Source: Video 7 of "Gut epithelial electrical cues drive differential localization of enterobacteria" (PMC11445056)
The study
The authors measure electrical activity of the mouse caecum lining, test where Salmonella and E. coli settle on it, and film bacteria in sealed microfluidic chambers to ask how they move in an applied electric field (galvanotaxis).

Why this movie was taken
It is the in vitro galvanotaxis assay on a chemotaxis-deficient mutant of Salmonella enterica serotype Typhimurium (14028S background) lacking the chemotaxis protein CheB. The bacteria express EGFP, shown in greyscale as a single panel labelled "CheB eGFP". They are in motility buffer in a channel about 120 µm high, filmed on an inverted epifluorescence microscope with a 40x oil objective. Most experiments used 2 V/cm; the strength and polarity for this movie are not stated, and no polarity mark is seen in the first or last frame (the paper's trajectory plots put the cathode on the right). The methods give one frame per second for up to 4 min; the printed clock runs 00:00 to 04:00. Scale bar 20 µm.

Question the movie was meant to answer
How do bacteria lacking CheB move when an electric field is applied, and does their movement have any preferred direction?

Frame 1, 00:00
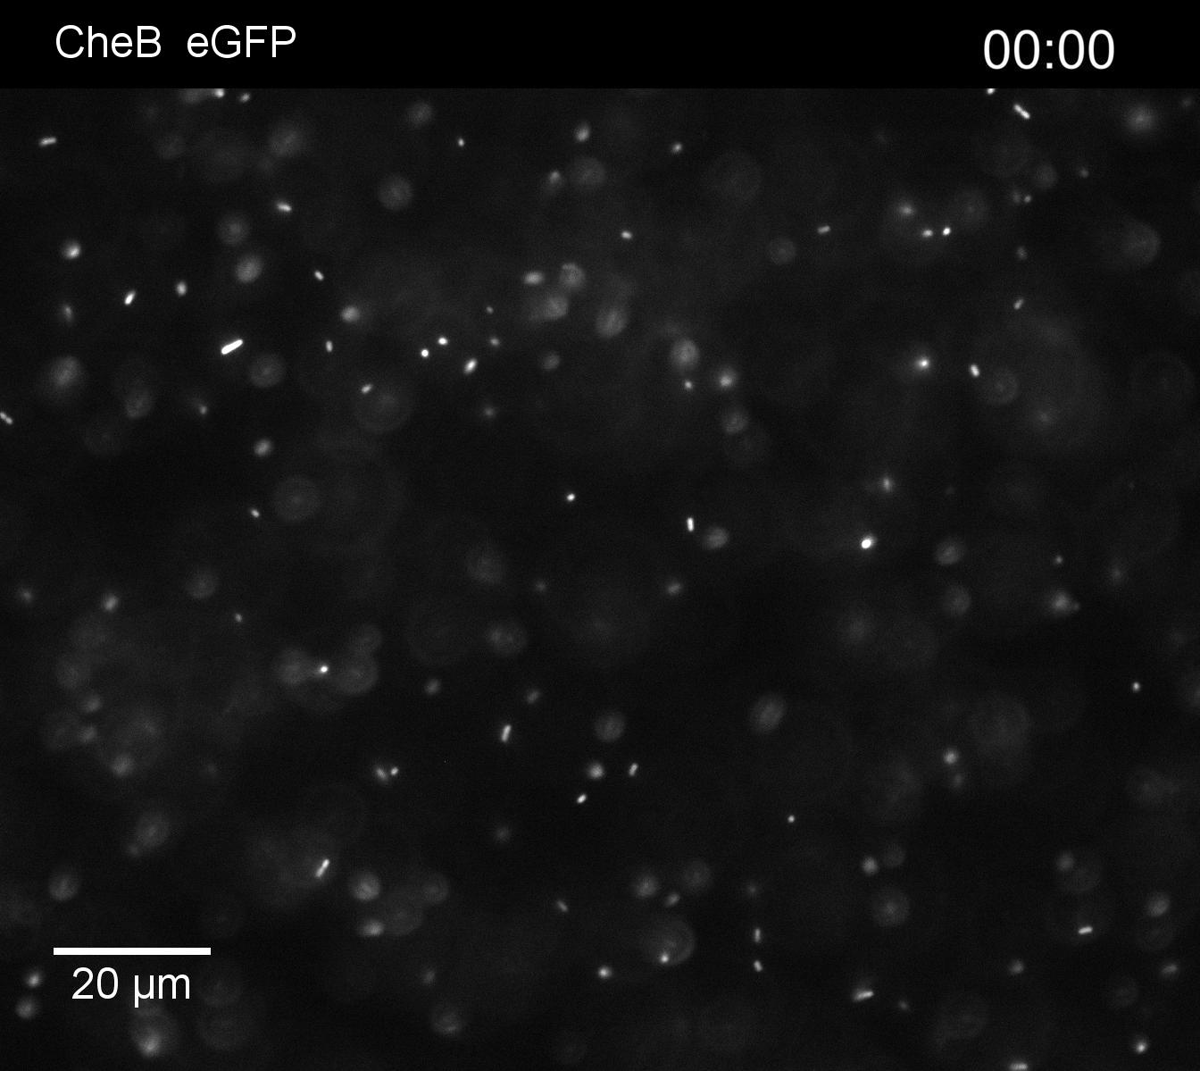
These are Salmonella rods about 2 to 3 µm long, each filled with EGFP that reports the cell body but not the flagella driving it. In wild-type Salmonella, counterclockwise motor rotation bundles the flagella for a run, and CheY-P switches motors clockwise to cause a tumble. Chemoreceptors set CheY-P through the kinase CheA, and CheB resets the receptors by removing methyl groups. Without CheB, receptors stay over-methylated and CheA overactive, so from other work these cells should tumble excessively and adapt poorly, while their motors remain functional.

The experiment therefore asks whether directional movement in a field needs this adaptation step. The field could also act without chemotaxis signalling, by electrophoresis of the charged cell surface, by electroosmotic flow along the chamber walls, or by reorienting swimming cells.

At 00:00 the bacteria are dispersed through the fluid as mostly separate cells, with no accumulation along one side. The sharp rods lie near the focal plane, and the dim discs and rings are cells at other depths of the roughly 120 µm channel. In-focus rods point in varied directions, and those seen as dots are probably end-on, so no common alignment is evident. One frame cannot show swimming, tumbling or drift, or whether the field is already on.

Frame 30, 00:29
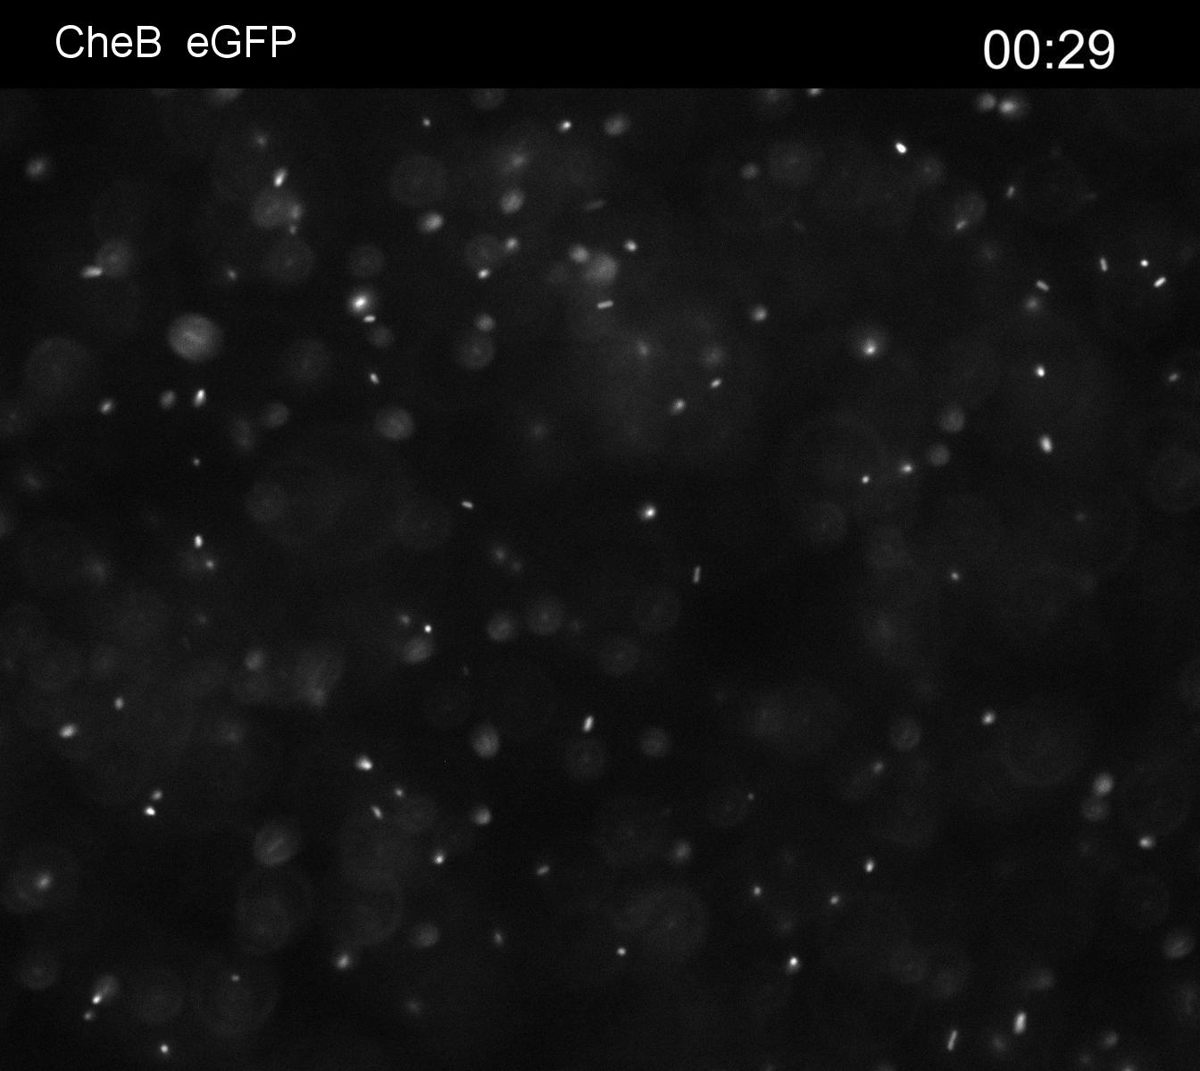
The CheB-deficient bacteria wander within a few micrometres of where they started instead of making sustained runs. One bright rod ends about 5 µm from its origin and blurs into a disc as it moves out of the focal plane; another shifts only 2 to 3 µm, and one near the lower edge goes sideways and returns. Their rods keep turning, alternately side-on and end-on.

Excess CheY-P could break runs this short, but thermal motion alone is enough here. Mean squared displacement grows steadily, by about 0.45 µm² per axis each second, and successive one-second steps are unrelated in direction. That is a diffusion coefficient near 0.2 µm²/s, about what Brownian motion gives a cell this size in water, so most of these cells are probably not propelling themselves. Only about 1% of sharp cells appear and vanish within a second, so fast swimmers in view can be only a small minority.

The population shows no net drift at any depth. With no polarity mark shown, the field is probably off and this is the resting baseline.

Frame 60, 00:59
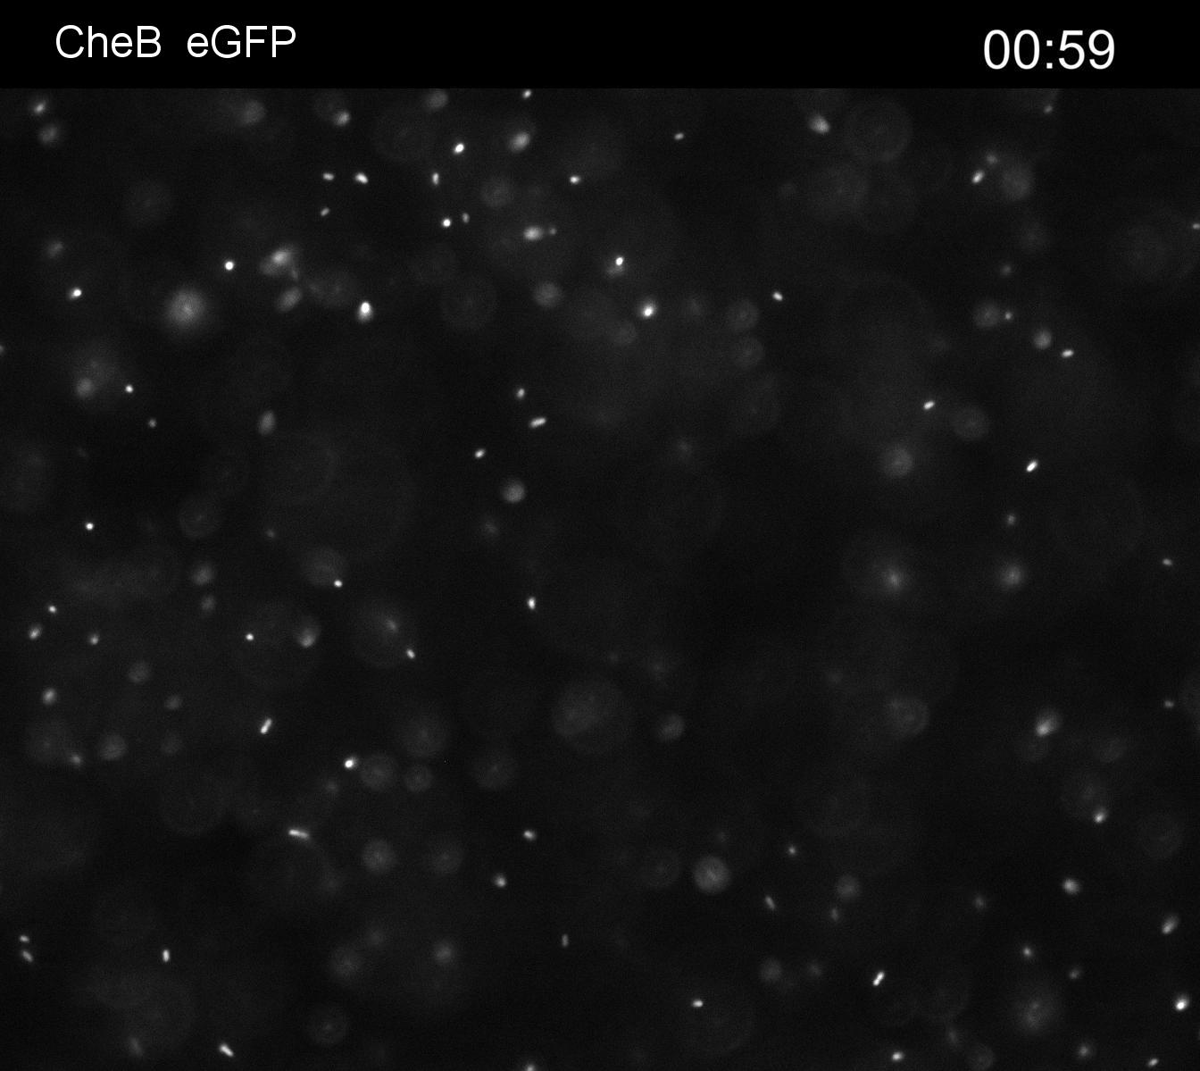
The CheB-deficient cells keep exploring their surroundings in all three dimensions without streaming toward either side. A bright cell in the upper left blurs into a disc as it leaves the focal plane, then sharpens again at 00:59 within about 2 µm of its starting point. Its large neighbour stays within roughly 5 µm and comes closer to focus, while a deeper cell in the lower half moves perhaps 10 µm. These displacements differ in direction, and the sharp rods still point every way.

The wandering remains diffusive: about 5 µm of net travel in half a minute is what the earlier one-second steps predict by chance, so broken runs are not needed to explain it. Sharp rods that fade within 5 s need not be swimmers either, since diffusion along the optical axis carries a cell out of the thin focal plane in that time. A small swimming minority remains possible.

No polarity mark has appeared and population drift is still zero, so there is probably still no field acting, and no fluid flow carrying the cells.

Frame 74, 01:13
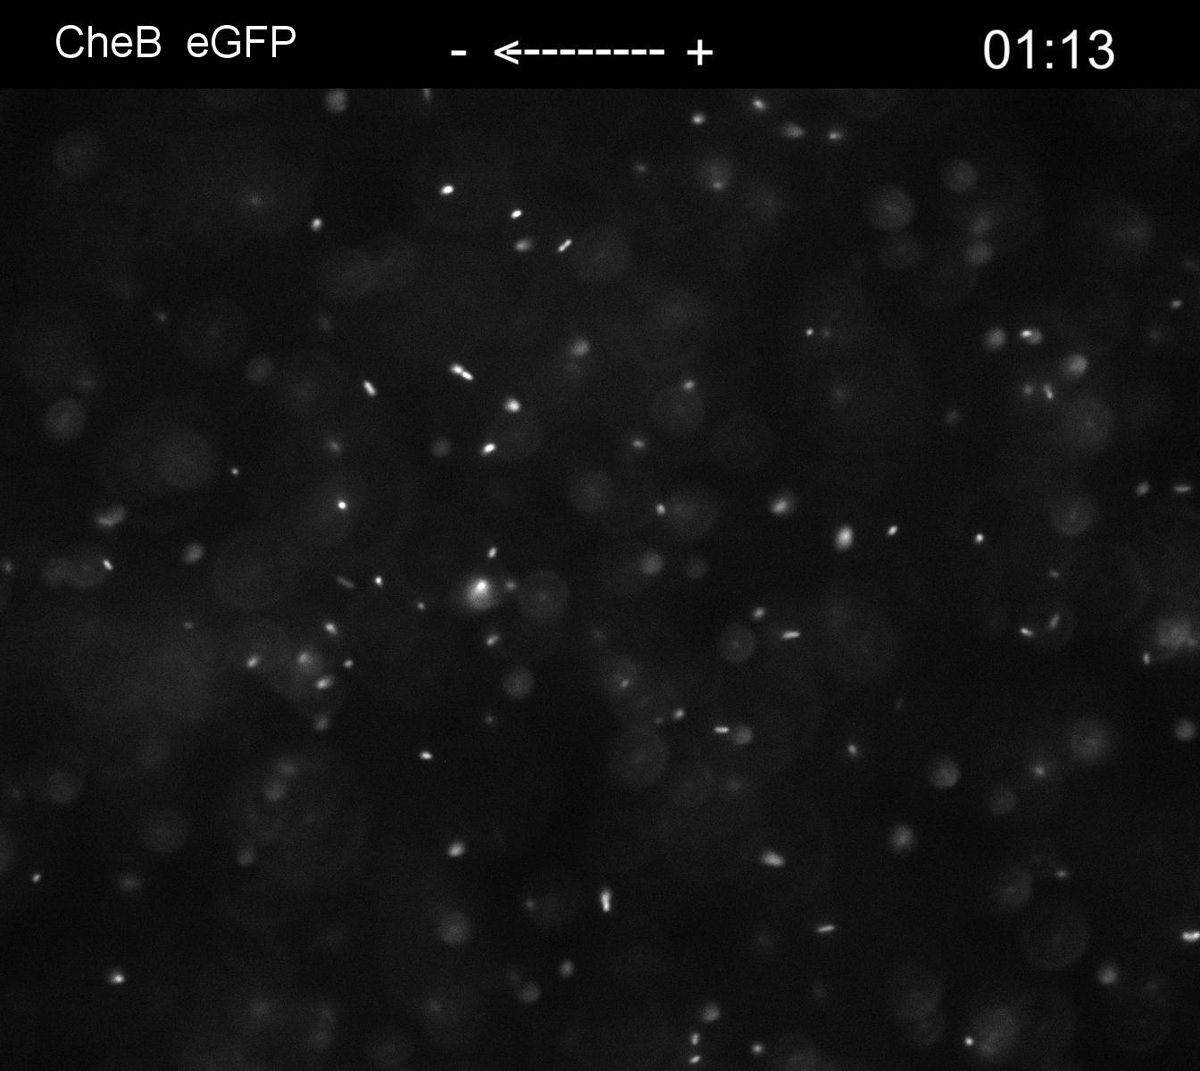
The CheB-deficient population has switched from local wandering to collective movement toward the cathode, the side the polarity mark labels negative from 01:01. Movement begins between 00:59 and 01:00, just before the mark is shown, and reaches full speed within about a second. Across the view the cells average about 12 µm/s. A tight pair of rods and a large bright cell, followed from 01:04 to 01:13, travel steadily at nearly 10 µm/s and so belong to the slower half.

The pair turns as it travels and rods elsewhere still point in many directions. Cells scatter sideways no more than they did before the field, so they are probably being carried rather than making aligned runs. Electroosmotic flow along negatively charged walls is one candidate; simple electrophoresis of a negatively charged surface would pull toward the anode, so the net drift would be the balance of the two. In the paper's companion movie at 2 V/cm, Salmonella and E. coli in one channel move to opposite electrodes, so fluid flow alone cannot set direction there. Active steering remains possible, but this movement does not need CheB-dependent adaptation.

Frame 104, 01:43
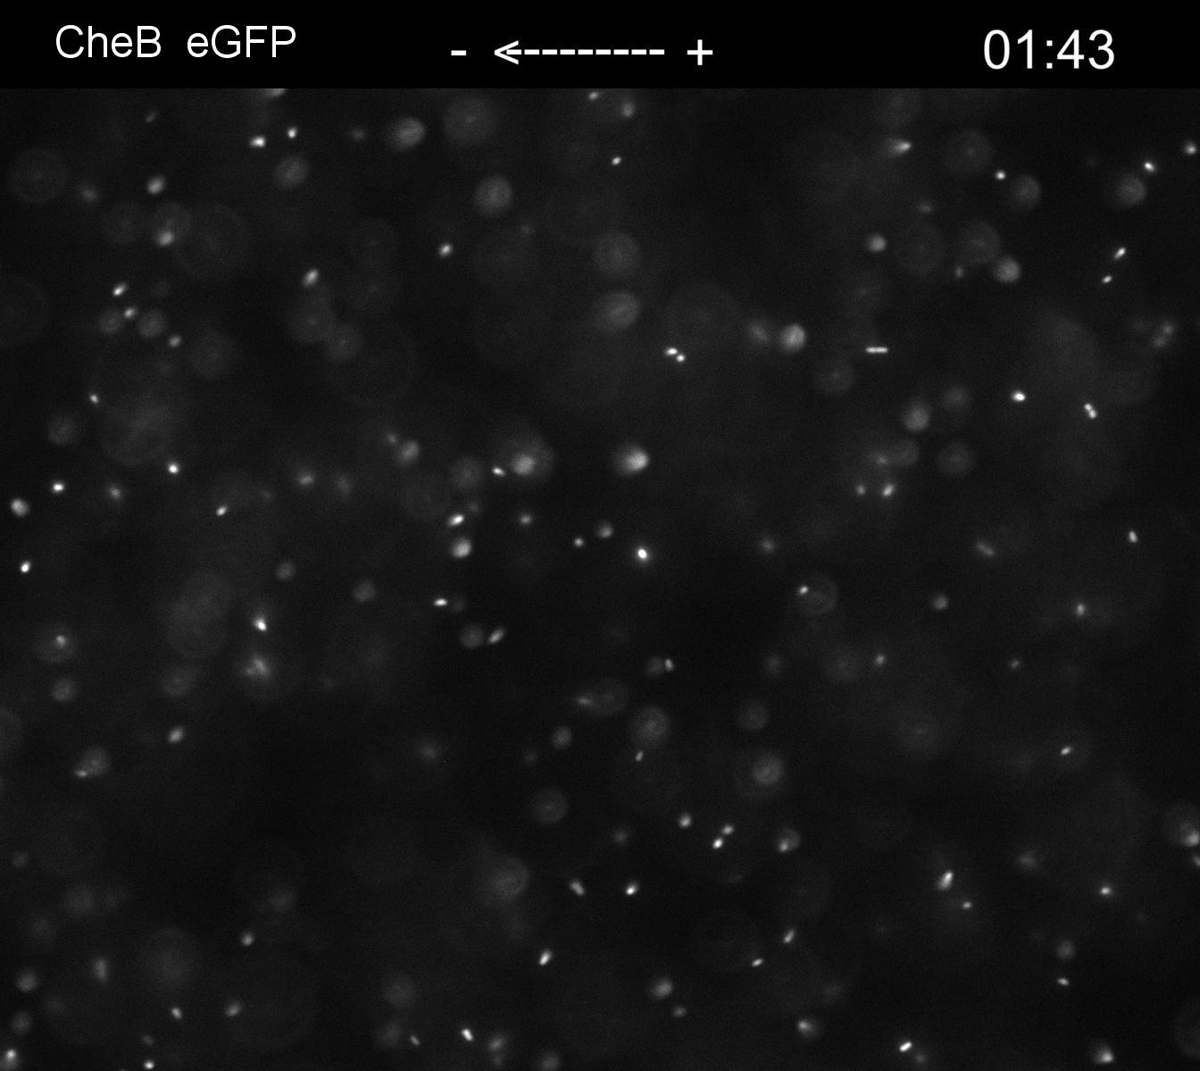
The CheB-deficient population stays in bulk transport for the whole interval, with no return to the local wandering of the first minute. In every second from 01:13 to 01:43 the cells step toward the cathode, averaging about 12 µm/s without speeding up or fading. The tight pair of rods and the large bright cell reach the cathodal edge region by 01:18; the bright cell travels roughly 9 µm/s, close to its earlier rate.

Blurred, deeper cells move cathodeward too, and no group moves toward the anode. Similar numbers remain spread across the view at 01:43, so departing cells are replaced from the anodal side rather than collecting at the cathode.

Rods at 01:43 still point along, across and oblique to the field. Shared movement across depths without clear alignment strengthens the case for passive carriage, whether by electroosmotic flow or by its balance with electrophoresis of the cell surface. Non-motile cells of this strain would be needed to exclude active galvanotaxis.

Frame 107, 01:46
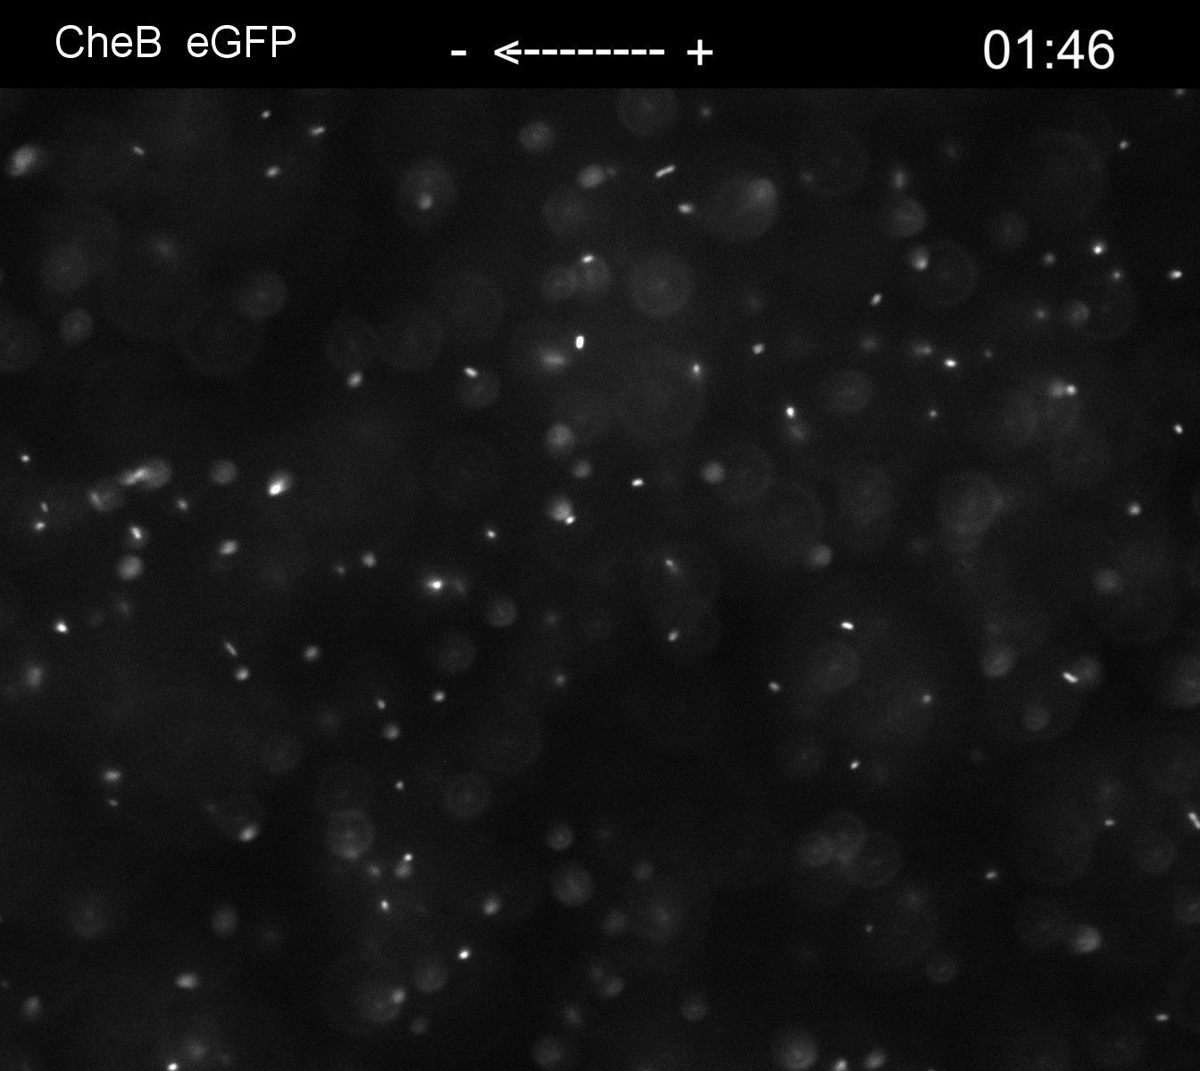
The field still drives CheB-deficient cells toward the cathode, but at different rates, from about 8 to 15 µm/s across the population. Two rods almost touching at 01:43 separate steadily because the leading one travels at nearly 14 µm/s, about 1.6 times as fast as its neighbour.

Uniform carriage cannot explain this spread, and swimming probably does not either. Each cell keeps its own speed from one second to the next, while its sideways scatter stays as small as in field-free Brownian motion; cells swimming in random directions would also spread across the field. Flow that varies with depth explains at most part of it: defocused cells run slightly faster on average, yet sharp cells near one plane span almost the full range. Differences in surface charge between cells, which would set how strongly electrophoresis opposes the drift, are a plausible cause but are not reported here.

The rods do not hold a heading. One cell turns from oblique to across the field, and a rod first parallel to the field ends nearly end-on, yet both keep moving cathodeward. That favours passive transport over sustained steered runs.

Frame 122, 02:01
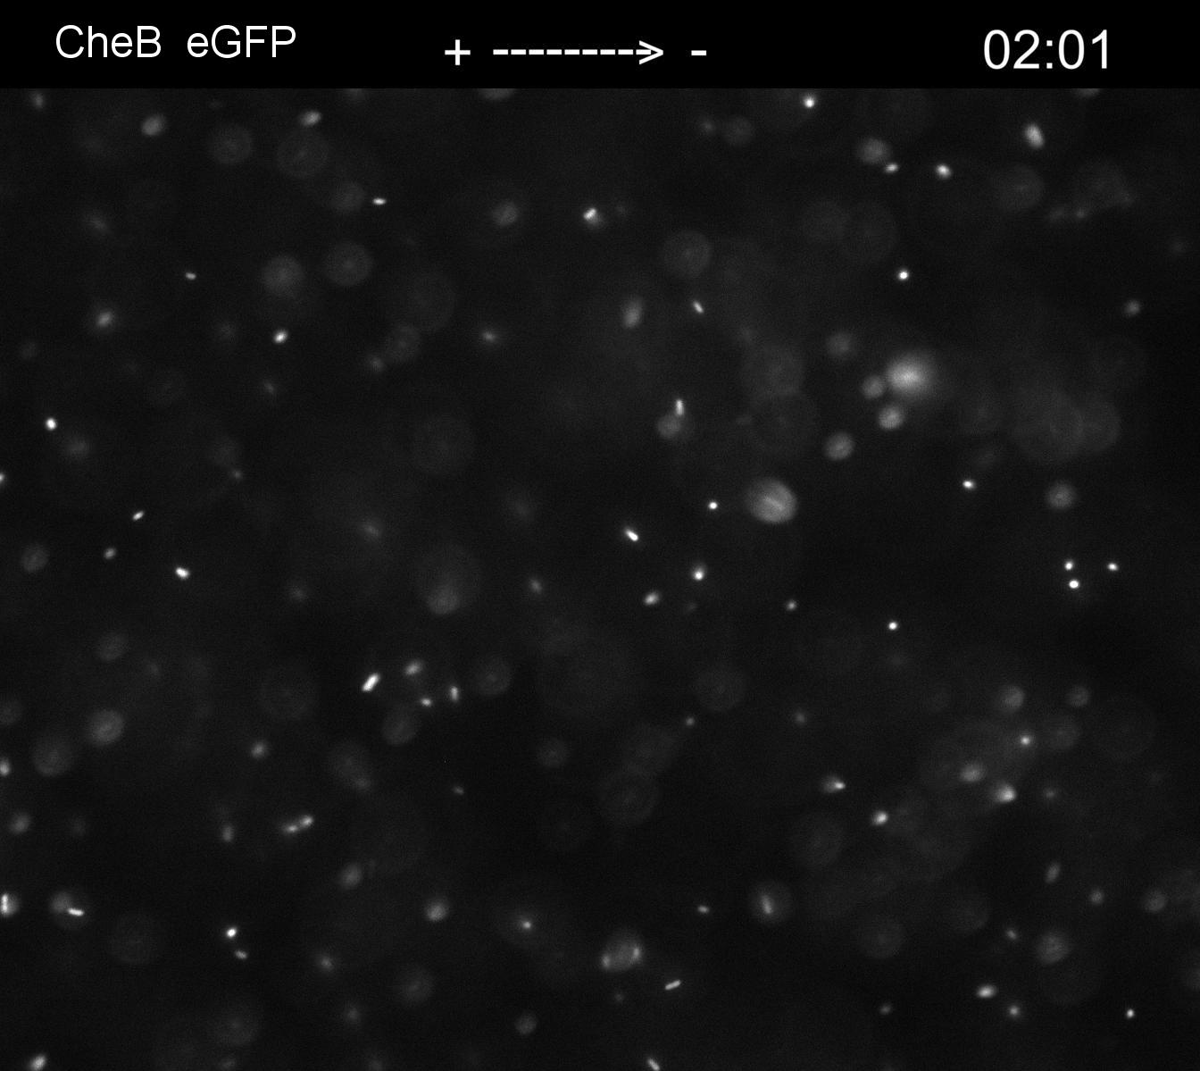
Reversing the field has reversed the transport of CheB-deficient cells. Until 01:59 the old cathode lay left and two large, out-of-focus cells moved toward it at roughly 12 µm/s, while a close pair of sharper cells managed about 8 µm/s. Between 01:59 and 02:00 all of them turn back toward the right-hand cathode, which the mark shows from 02:01. The size of that first step implies that the turn came about 0.2 s after 01:59, and full speed is regained by the next second.

Cells retrace their incoming paths at their own rates: the faster, large cells return at about 11 µm/s and the slow pair at about 7 µm/s. Each cell's speed is thus largely a lasting property of that cell or its position, not a passing burst of swimming.

This rules out a constant background flow as the main cause and ties direction to polarity. Electroosmotic and electrophoretic drift should both reverse almost instantly, carrying cells whatever their heading. Active reorientation would have to occur in a fraction of a second in nearly every cell, which is unlikely. Neither explanation would need CheB-dependent adaptation.

